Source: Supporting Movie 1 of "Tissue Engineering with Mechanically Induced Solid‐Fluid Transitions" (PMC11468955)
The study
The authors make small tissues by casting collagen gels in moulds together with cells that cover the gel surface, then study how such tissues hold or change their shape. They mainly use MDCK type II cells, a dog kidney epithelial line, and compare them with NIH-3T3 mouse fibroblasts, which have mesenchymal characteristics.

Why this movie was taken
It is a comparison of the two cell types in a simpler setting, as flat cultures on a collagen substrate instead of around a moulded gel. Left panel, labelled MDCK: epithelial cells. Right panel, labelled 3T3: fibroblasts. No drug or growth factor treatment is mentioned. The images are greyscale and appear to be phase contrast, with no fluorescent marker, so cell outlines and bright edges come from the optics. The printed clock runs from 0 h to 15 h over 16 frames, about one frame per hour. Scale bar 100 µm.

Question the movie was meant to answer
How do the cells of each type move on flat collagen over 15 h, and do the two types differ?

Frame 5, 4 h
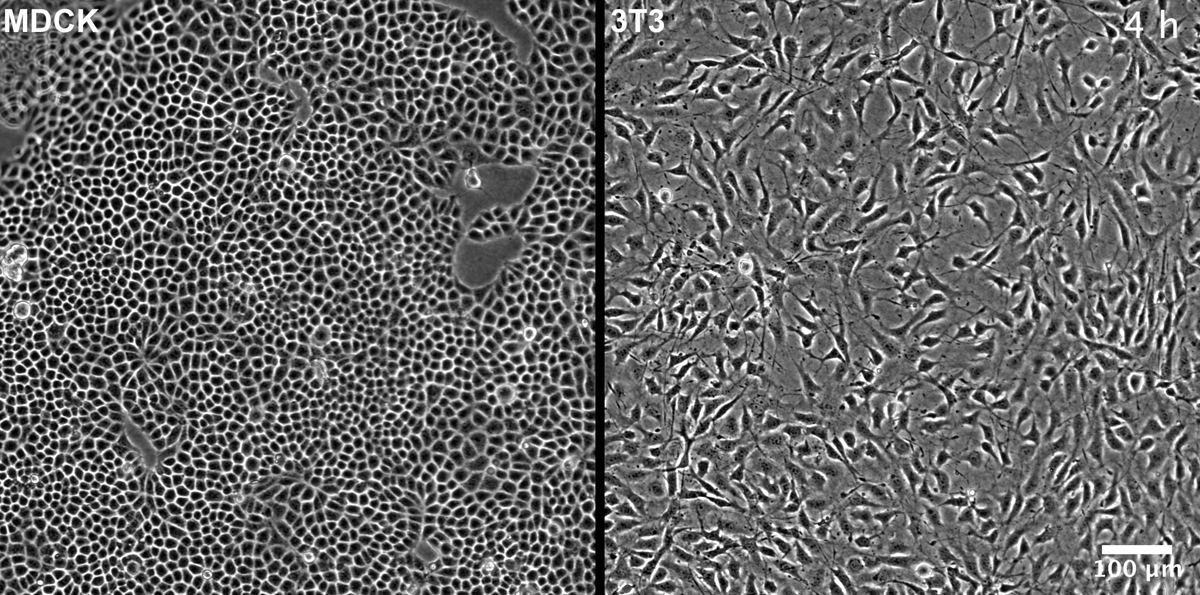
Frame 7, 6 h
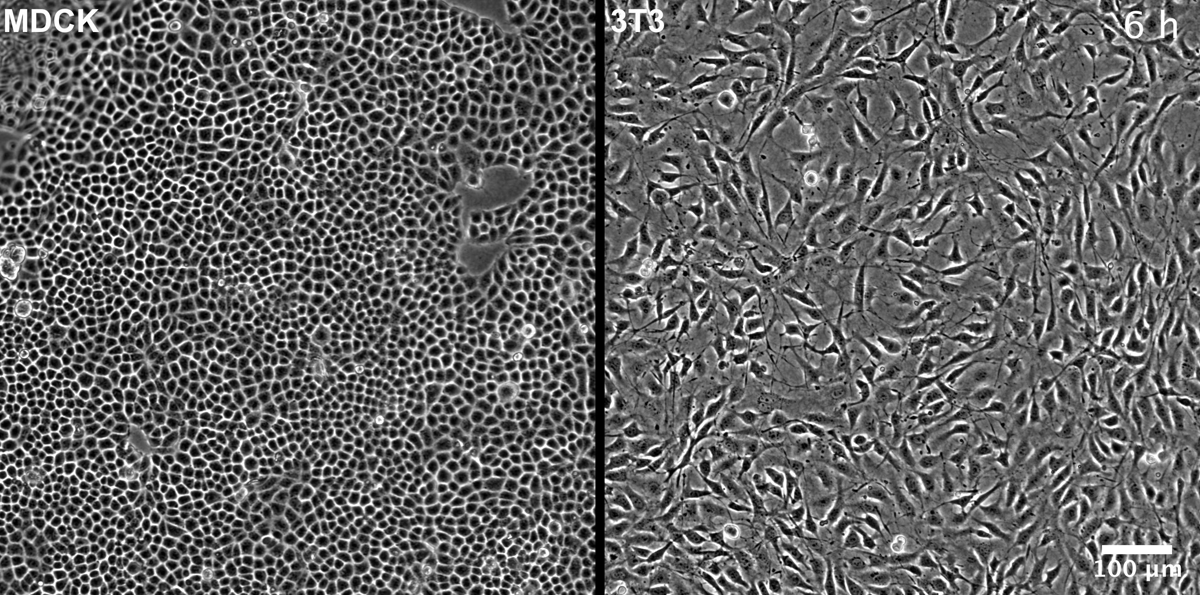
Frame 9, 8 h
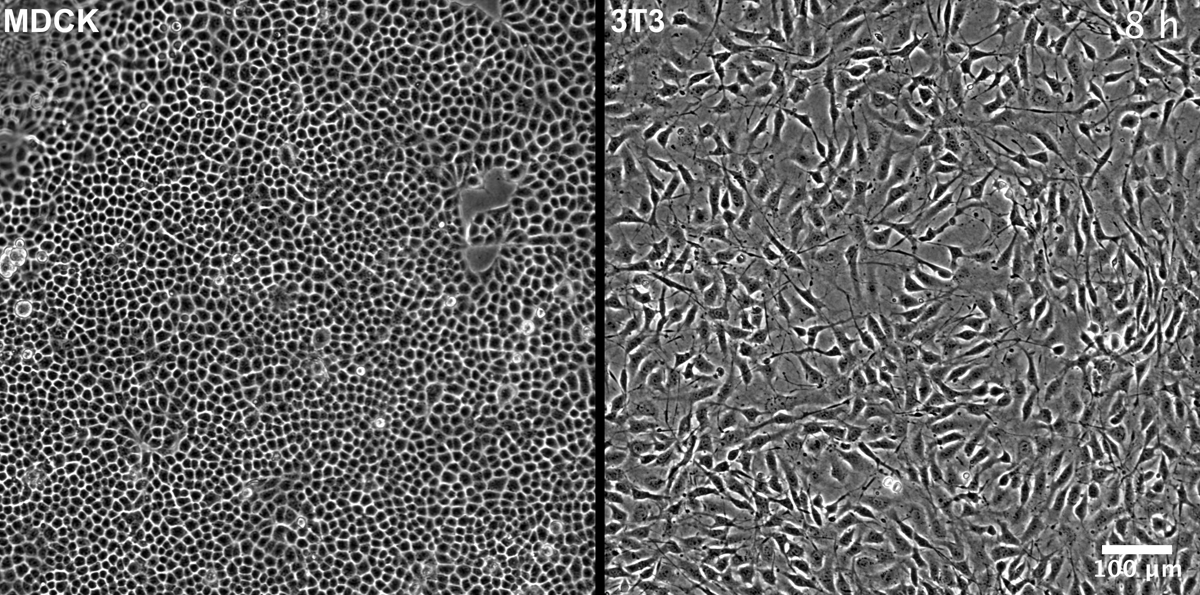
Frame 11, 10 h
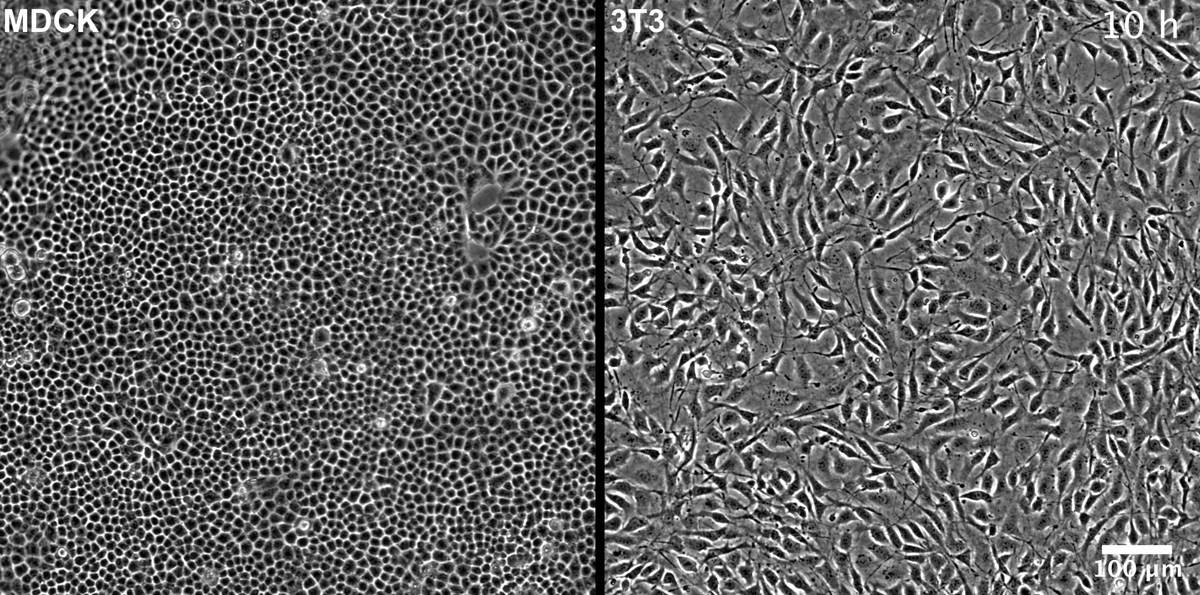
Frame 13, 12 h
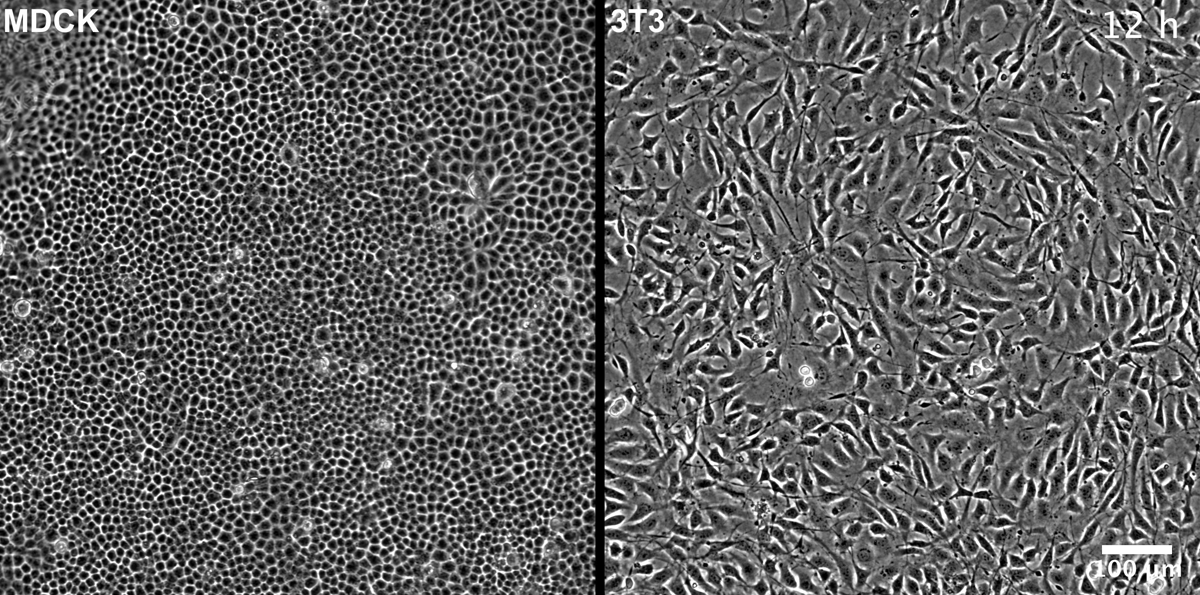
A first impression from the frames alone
Bright rounded cells appear one after another in one small neighbourhood, stay for hours, then turn granular and fade in place. Seen in frames: one small refractile body appears at about 4 h, and others join it within a few cell diameters by 6-8 h. The group holds nearly the same positions through 10 h, looks granular at about 11 h, and is almost gone by 13-14 h while the surrounding mosaic stays intact. Established knowledge: mitotic rounding usually lasts about an hour or less, so a bright state of about 6 h does not fit division. Crowded epithelia extrude cells, and epithelial cells can engulf dying neighbours. Inference: this may be a local cluster of extrusions or deaths, where one event or a local compression raises the chance of another nearby, followed by clearance. The fading could be degradation, engulfment or washing away. The cluster could also be fragments of one dead cell. The notes mention late bright cells only as a general increase.

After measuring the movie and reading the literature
Scattered cells shed from a crowding kidney-cell sheet
As one dog-kidney cell sheet closes its gaps and crowds, single cells round up, stay bright for one to many hours, and in 19 of 24 cases that could be followed then turn grainy or fade in place, at many sites rather than in one clearly special cluster.

What cannot be tested comes first: this is one field, one focal plane, hourly frames and no death marker, so extrusion, death and the cause of fading are inferences.

The reader saw something real. Below the last gap a large bright ring appears between 3 and 4 h exactly where a broad dark cell had been, stays bright to 10 h, breaks into granules at 11 h and fades. Four more bodies appear around it at 4, 6, 7 and 8 h, about 35 to 120 µm away. Each keeps its place and fades, though not together, and faint granules last to 15 h. The mosaic stays closed; drift is slight and brightness stable.

The course is common in this sheet. I picked 36 onsets by eye; 24 begin early enough to follow, and 19 of those go bright and then granular or fade in place. Five do not: one shrinks away, one lasts a single frame and may be a division, and three still look round or bright at the end. At one site the neighbours form a rosette around the new body. The best reading is that single cells are pushed out of, or die in, a crowding sheet, round up and lose their contents. A bright state of several hours ending in granules does not fit division. Settled debris remains possible for some bodies, hardly for the one that replaced a cell.

The idea of a special cluster is not established. Pairs within 51 µm and 3 h number 5, against 3.2 for random cells (p=0.23) and 4.6 with times shuffled (p=0.50); a scan for dense groupings gives p of 0.19 to 0.42, and sites are of average local density. Some measurements lean the other way: early onsets at any lag give p=0.043, the strictest automatic list gives p=0.031 to 0.033 at wider distances, and all counts exceed expectation. These are uncorrected and show no link in time, so regional unevenness would suffice. The test detects one induced event in five in 90% of simulations but one in ten only in half, so weak contagion stays open.

The paper uses this movie for arrest at confluency. Figure S4a prints the same field, with the first body visible at 5 and 10 h and many bright bodies at 15 h, unmarked. It reports extrusion only for light-killed cells. Extrusion from crowded MDCK sheets in phase contrast is known, and clustered death has been tested in flies. The finding is sound and ordinary.

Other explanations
1. Shared local cause or one death promoting others. For: five events in 4 h within about 120 µm; p=0.043 for early onsets and p=0.031-0.033 in the strictest automatic list. Against: time shuffling gives no space-time link (p=0.24-0.82 across the 3 h tests), scan p≥0.19, density percentile 0.51, site chosen after the fact. A fixed regional difference in rate explains a spatial excess without contagion. Some spatial unevenness about 25-30%; actual contagion about 8%. 
2. Mitotic rounding. Against: A is bright for 7 frames and ends granular. Plausible for 66 and not excluded for bodies first seen in the last frame. For this group about 2%. 
3. Debris or loose cells settling. For: a ball at (25,305) and clumps at the left edge are present from the start; the six last-frame bodies cannot be judged. Against: A replaces a cell; bodies keep place. About 8% for the group. 
4. Fragments of one dead cell. Against: separate sites and hours, A about cell size. About 3%. 
5. Engulfment as the route of fading: untestable here; lysis fits equally.

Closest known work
Nearest opened: PMC12571905 (passages): MDCKII live cell extrusion in crowded monolayers, filmed in phase contrast. Same: line, optics, single cells leaving dense sheets. Differs: minute-scale precursors and mechanism; the passages read do not follow the hours-long fate. Left as new: only a rough timetable of fading, with no biological claim. 
PMC11378474 (passages): review/theory of jamming versus live extrusion in crowded epithelia. Same context, no such tracks seen. 
PMC11472926 (passages): isolated versus clustered apoptosis in Drosophila against random simulations; ERK activation around a dying cell prevents clusters. Same question, other organism; clustering is established there, not here. 
PMC10108703 (passages): extrusion cascade in EGFR-mutant fly embryos; mutant and tissue-wide. 
Abstracts only: PMC5216131 (secondary necrosis of uncleared apoptotic cells); PMC10837083 and PMC13181137 (epithelial engulfment).

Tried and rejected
The blob detector gave many false tracks on bright junctions (108 tracks), so onsets were curated by eye, unblinded. Its run lengths were dropped. Tests: cell-position null, time shuffling, scan, corner exclusion (5 vs 3.16, p=0.20), local density, leave-out of A-E and of the last frame, three automatic lists; simulated clusters as positive control. Three p values below 0.05 and one at 0.050 arose among more than thirty comparisons and are reported as leaning against independence. The 3T3 comparison (spots re-found after 3 h: 29% vs 59% in MDCK) was dropped because in 3T3 the detector mostly catches cell edges.

